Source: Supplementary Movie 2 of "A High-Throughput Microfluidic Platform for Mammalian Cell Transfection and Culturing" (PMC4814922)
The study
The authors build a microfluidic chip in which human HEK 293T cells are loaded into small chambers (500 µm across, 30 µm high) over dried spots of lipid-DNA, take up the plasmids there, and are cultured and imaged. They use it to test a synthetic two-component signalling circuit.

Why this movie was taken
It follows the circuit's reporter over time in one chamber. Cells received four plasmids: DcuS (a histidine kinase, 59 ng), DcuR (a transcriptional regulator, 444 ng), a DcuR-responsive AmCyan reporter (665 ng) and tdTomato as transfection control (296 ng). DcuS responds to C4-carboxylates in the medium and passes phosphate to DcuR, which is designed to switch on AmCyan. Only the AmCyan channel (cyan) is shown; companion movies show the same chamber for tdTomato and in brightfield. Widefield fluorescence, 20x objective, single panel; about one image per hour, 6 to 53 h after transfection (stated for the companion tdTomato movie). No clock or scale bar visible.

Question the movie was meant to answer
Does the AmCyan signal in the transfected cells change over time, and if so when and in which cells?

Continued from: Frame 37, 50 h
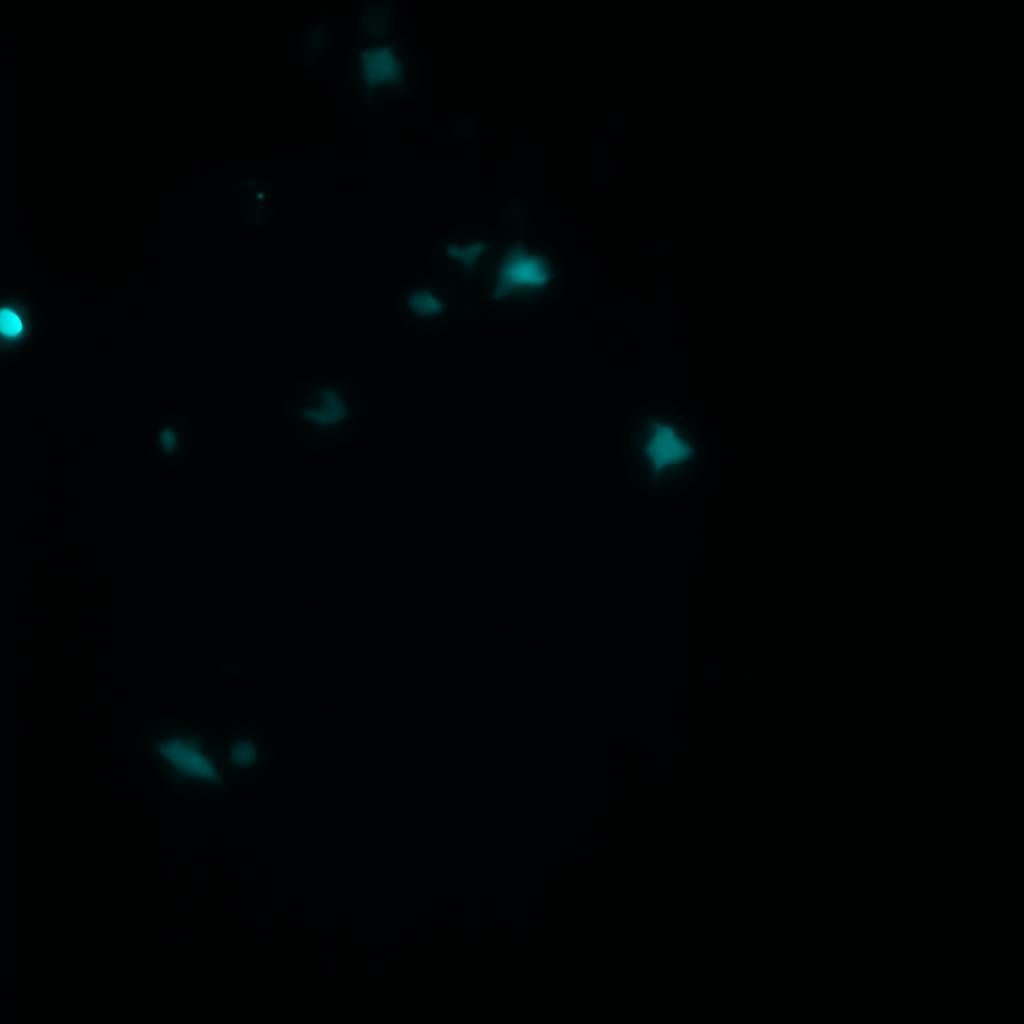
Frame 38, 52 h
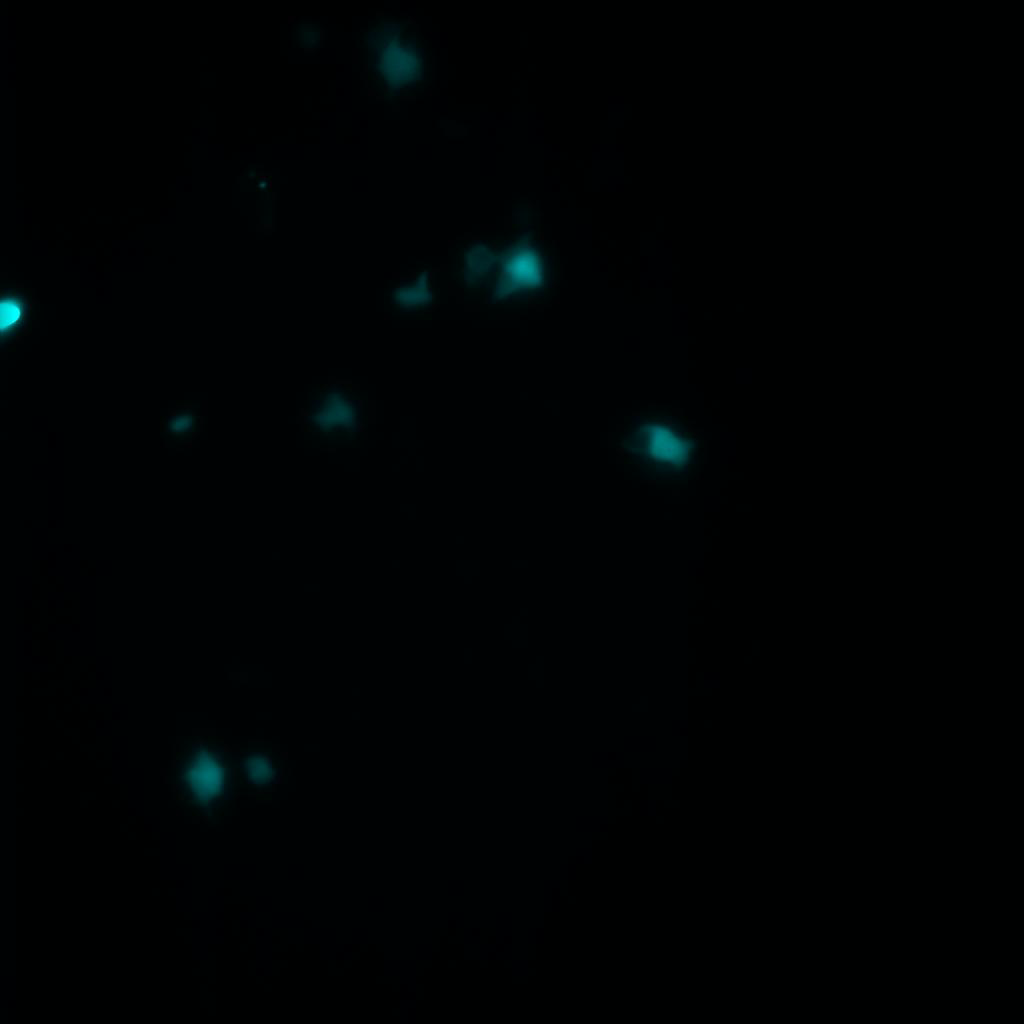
By 52 h the circuit's output is still rising in cells that already carry AmCyan, with no new cell clearly switching on. Summed AmCyan over the chamber, without the edge cell, is about a tenth higher than at 50 h. The cell farthest from the opening and its companion together gain about a quarter and the central cell about a fifth, whereas the far-wall cell gains only a few percent and may be nearing balance between synthesis and loss. The farthest cell shortens from a spindle into a brighter, compact diamond; stacking sharpens its peak but should not raise the summed signal this much, so continued synthesis is likely. Its companion neither brightens nor divides and loses its smooth round outline, which weakens the approaching-mitosis and death readings. The two shift together while the chamber stays still, so they may be linked by contact or an unseen cell sheet.

The central cell's notch has gone, making a passing indentation likelier than a vacuole or reporter-poor nucleus. One daughter becomes broader and dimmer against the undivided neighbour, probably by spreading, while the other extends a process. The far-wall cell spreads a faint sheet beside its bright body. The saturated edge cell slips slightly farther out of view, so its output remains unreadable.

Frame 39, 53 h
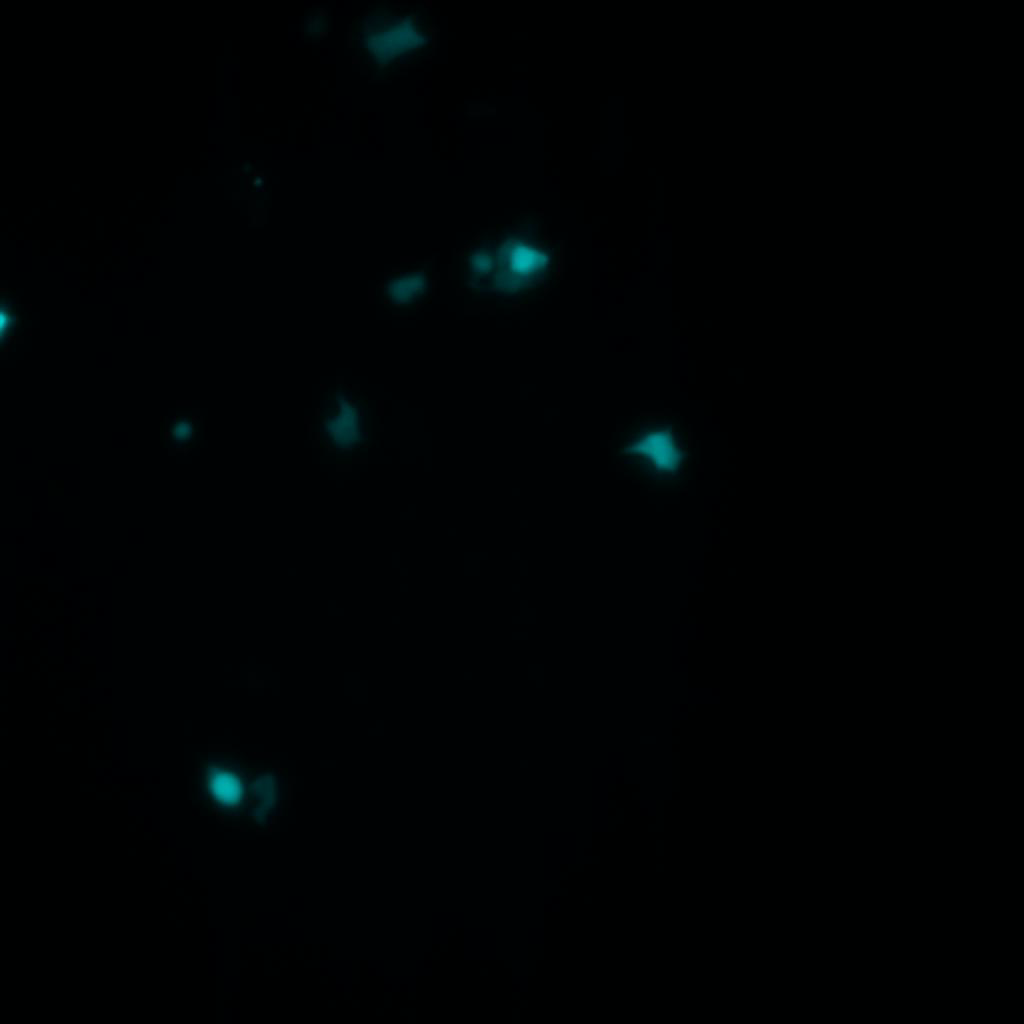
Reporter output is still climbing at this last frame: no new cell switches on, but summed AmCyan, without the edge cell, rises almost another tenth in this step and about a third since 49 h. The cell farthest from the opening draws into a smooth, brighter oval; rounding exaggerates its peak, but the summed signal of it and its companion also rises by nearly a fifth, so synthesis continues. Mitotic entry or detachment is possible. Its companion does the opposite, spreading into a dim, branched outline, so its earlier disc was temporary.

The daughter beside the undivided neighbour contracts and brightens, with a small lobe below it, while its sister retracts its process. The neighbour has a bright core partly surrounded by dimmer signal, either its own spread margin or an overlapping cell. The central cell gains reporter too, and its notch returns with a pointed corner, supporting a changing cell edge. The far-wall cell extends a taper and gains least. The edge cell moves almost out of view while the chamber stays still.

Overall, AmCyan rises in a few cells at staggered times: rare early expressers, two abruptly lost, then a broader rise, clearest from about 36 h, that has not levelled off. About a dozen cells show AmCyan, against some fifty tdTomato-positive ones. The rise need not report C4-carboxylate, because DcuS-DcuR phosphotransfer is constitutive in mammalian cells (PMC7303213); without a DcuS-free control, leak also remains possible.

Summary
HEK 293T cells here are asked to build a bacterial pathway from plasmids: DcuS senses C4-carboxylates and passes phosphate to DcuR, which should switch on AmCyan. At 6 h there is almost no output, although some cells already carry tdTomato. By 10-13 h a rounded leading cell accumulates AmCyan while a second rises weakly, and by about 18-19 h the leader reaches display saturation. A third cell switches on by about 17 h, brightens, starts to fade by 25 h and is gone at 26 h. The leader vanishes between 37 and 38 h, leaving specks. Both cells lose tdTomato in the same step, so they probably lysed or detached; circuit shut-off would have spared tdTomato. Faint spread cells, visible by 27 h, brighten mainly from about 33-36 h. One appears to divide at 40-44 h, and a cell by the far wall becomes one of the strongest expressers. Output is still climbing at 53 h: without the edge cell, summed AmCyan rises more than fivefold from 38 to 53 h. The recording has seven further frames in which it rises by about another 40%. If all 46 frames span the stated 6-53 h, the hour labels are stretched by about a third.

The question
Yes, AmCyan changes over time, but in few cells and not in step. The 6 and 13 h frames show the first clear onset, and 27 h shows weak expressers alongside the saturated leader, with the third cell already gone. The 45 and 53 h frames show the later, broader rise, including the far-wall cell, the daughters and their neighbour, and the cell farthest from the opening. The tdTomato movie shows about 12 positive cells at 10 h, 20 at 27 h, 45 at 38 h and some 50 or more later, against about a dozen with AmCyan at 53 h. Many transfected cells therefore stay dark in AmCyan. Saturation hides the leader's output, rounding inflates peaks, and cells move or leave view. DcuS-DcuR phosphotransfer is constitutive in mammalian cells (PMC7303213), so the rise is better read as circuit assembly than as ligand sensing; without a DcuS-free control, promoter leak also remains.

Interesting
1. Two bright, rounded cells lose both reporters within one frame, while the late, spread expressers mostly persist. Heavy expression or lipid-DNA dose may be toxic. The losses are clear; the cause is a guess, since two cells are few and loose cells can wash away. A death dye and a DNA dose series would test it.

2. The late rise has two patterns. The far-wall cell has bright tdTomato for many hours before AmCyan climbs, so slow DcuR build-up or few circuit plasmids is likelier than late DNA entry. The central cell and the one farthest from the opening gain both reporters almost together, amid a general wave of new tdTomato cells. That fits late nuclear entry, which in HeLa and U2OS cells follows mitosis (PMC8776997). The patterns are clear; the mechanisms are not. Tracked divisions and cell-cycle arrest would test the second, and varied DcuR dose the first.

3. The second cell stays compact and dim for some 40 h without visible division. Its tdTomato also levels off, so this is not specific to the circuit. It could be an arrested cell balancing synthesis and loss, or a dead cell retaining stable reporters. Tracking in both reporters makes its identity fairly secure, but not its viability. A viability dye and recovery after photobleaching the whole cell would distinguish them.

